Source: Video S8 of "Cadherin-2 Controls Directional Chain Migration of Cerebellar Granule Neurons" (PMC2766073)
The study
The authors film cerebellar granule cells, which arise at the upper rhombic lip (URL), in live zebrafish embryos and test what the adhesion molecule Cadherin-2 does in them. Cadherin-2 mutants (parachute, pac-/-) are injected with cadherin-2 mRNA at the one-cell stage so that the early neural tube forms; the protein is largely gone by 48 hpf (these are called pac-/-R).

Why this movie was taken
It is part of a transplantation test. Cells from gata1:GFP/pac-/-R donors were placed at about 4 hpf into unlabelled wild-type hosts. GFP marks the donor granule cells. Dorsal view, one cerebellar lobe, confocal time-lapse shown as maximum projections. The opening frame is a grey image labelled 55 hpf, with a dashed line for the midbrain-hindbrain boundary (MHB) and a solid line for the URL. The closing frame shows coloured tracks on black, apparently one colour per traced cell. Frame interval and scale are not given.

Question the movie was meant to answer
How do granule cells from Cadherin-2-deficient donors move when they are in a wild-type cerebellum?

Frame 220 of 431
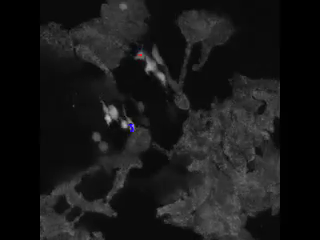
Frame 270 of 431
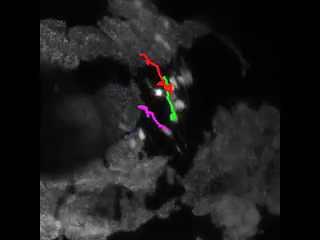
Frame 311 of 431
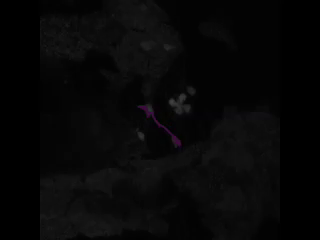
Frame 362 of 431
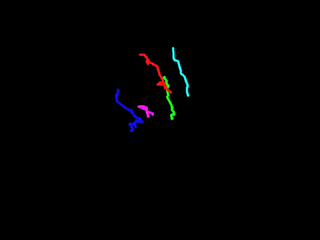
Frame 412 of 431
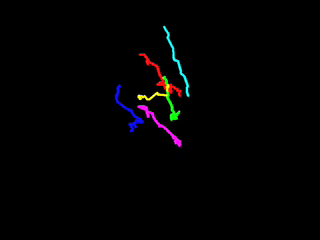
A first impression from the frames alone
Donor cells may keep a common axis of travel while losing agreement on which way to go along it. Frames: four long tracks (the parallel pair, the cell returning to the URL, the straight lateral runner) and part of the run toward the MHB lie on roughly similar oblique axes, but the cells travel them in opposite senses. Only the cell joining the cluster crosses clearly at an angle. The background question treats direction as one property, and my notes called the headings 'conflicting', which hides this. Inference: host tissue or aligned processes may set a bidirectional track without donor Cadherin-2, while donor Cadherin-2 chooses the forward end. This is more specific than random wandering.

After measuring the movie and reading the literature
Mutant cells: shared axis, opposite directions, one film
In one film, five of six traced cerebellar neurons lacking an adhesion protein moved along the normal route's line, two forwards and three backwards, but the paper's pooled plot of such cells, read by eye, does not show this as a general rule.

The claim that these cells keep a line of travel and lose only the sense fails its most useful test. The paper pools mutant donors in Fig. 5H. Of 18 points I could read 16: no axial order (R2 0.17, p=0.64), and 11 of 16 in the forward half, whereas 17 wild-type points in the same crop give R2 0.73. The reading is by eye and the time windows may differ from whole tracks, so it lowers rather than closes the case. Two other tests cannot be run here: host fibres are unlabelled, and no host landmark allows full drift correction.

Granule cells normally leave the rhombic lip and travel obliquely forwards and sideways. In this film, Cadherin-2-deficient granule cells do so in a normal host. Within the film the description largely holds. Five of six author arrows lie near the wild-type axis, two forwards and three backwards; the sixth crosses. Opposite runs happen at the same time, so drift does not create them. Split into steps, the six traced cells moved 123 px forward and 143 px back along that axis, out of 317 px. Cell bodies, untraced cells included, are elongated along 113° (R2 0.75), as in wild-type donors (0.65 at 105°).

Even so, six arrows show no axial order above chance (p=0.13); only a test against the control axis, chosen after seeing the controls, reaches p=0.028. The difference from the whole mutant has an interval that includes zero. Whole-mutant cell bodies show weak order on a similar axis (109°), donor processes lie about 30° off the soma axis, and a looser soma measure was poor in one wild-type film. Automatic tracking of all cells failed its control.

A plainer account fits: cells lose persistence and wander, and three of six finish near a later cluster. Centrosome and leading edge often move oppositely in such mutants (Fig. 8I), which might allow reversals without any host track; this is inference.

The paper prints these six arrows (Fig. 5F) and calls the movement non-directional. In what I read it does not separate axis from sense or give donor soma orientation. Facial motor neurons with blocked Cadherin-2 are also described as moving randomly (PMC5055392).

What survives is one embryo in which mutant cell bodies align with the normal route. The cause is untested. Soma angles from all four transplants would settle it.

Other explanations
1) Host tissue gives a bidirectional track and donor Cadherin-2 picks the sense (first reader), about 12%. For: 5 of 6 arrows, step axis 123°, soma axis 113°. Against: Fig. 5H; S8 and S5 intervals overlap; S5 somata show weak order on a similar axis (109°); processes at 144-153°. Host unlabelled, so the cause cannot be tested.
2) Convergence on a cluster drives the reverse arrows, about 10% as the main cause, and plausible as a contributor. For: 3 of 6 cells (red, green, yellow) end near the later compact group. Against: cyan, blue and magenta (3 of 6) do not.
3) Narrow strip forces the axis, about 2%. Against: URL and MHB lines at 55 hpf run about 66-73° (my reading of the supplied frames), not 113-123°.
4) Drift, about 1% for opposite senses, because runs are simultaneous. Slow tissue remodelling over 26 h could tilt single angles; no host landmark allows full correction.

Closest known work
PMC2766073 (source, opened) is nearest: same cells and the same six arrows, read as loss of direction. Left as new: only the separation of axis from sense, and the donor soma axis in a wild-type host, both from one film.
PMC5055392 (opened, passages): dominant-negative Cadherin-2 only in zebrafish facial motor neurons gives random migration with many directional changes. Same: cell-autonomous need for Cadherin-2 in direction. Differs: other neurons; no axial analysis in the passages read.
PMC10368569 (review, opened, passages): repeats that Cadherin-2 controls coherence and, cell-autonomously, direction; no axis claim in what I read.
Seen in search only, not opened: PMC9845735 (without Celsr1 many facial neurons go rostrally: reversed sense, other molecule), PMC4522564 (N-cadherin maintains interneuron polarity), PMC2913244 (N-cadherin contact polarity in neural crest).

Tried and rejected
Tests the claim needs: (a) replication in other transplants: only Fig. 5H available, came out against; (b) axial order above chance in S8: not reached (p=0.13); (c) more axial order than whole mutants: interval includes zero; (d) all cells, drift-corrected: automatic tracking failed its control; (e) host fibres or membranes: unlabelled, cannot be run; (f) full drift correction to a host landmark: cannot be run.
Automatic spot tracking: S8 frames 60-106, larger steps R2 0.42-0.53 after median subtraction; frames 113-145 only 0.14-0.41. In wild-type S7 it gave R1 0.11-0.35 where author tracks give 0.64, so it is not used either way.
First soma analysis with merged objects gave S8 0.68-0.74, S7 0.60, S9 0.48, S5 0.16, and S4 0.29 at 150°, the last against expectation; repeated with single-cell-sized objects except S4. Thin-process mask contaminated by skin edges. Fig. 5H points read by eye from a blurred crop, some hidden; its windows are probably 4 h as in Fig. 4C. A search for bidirectional granule cell migration found nothing closer.

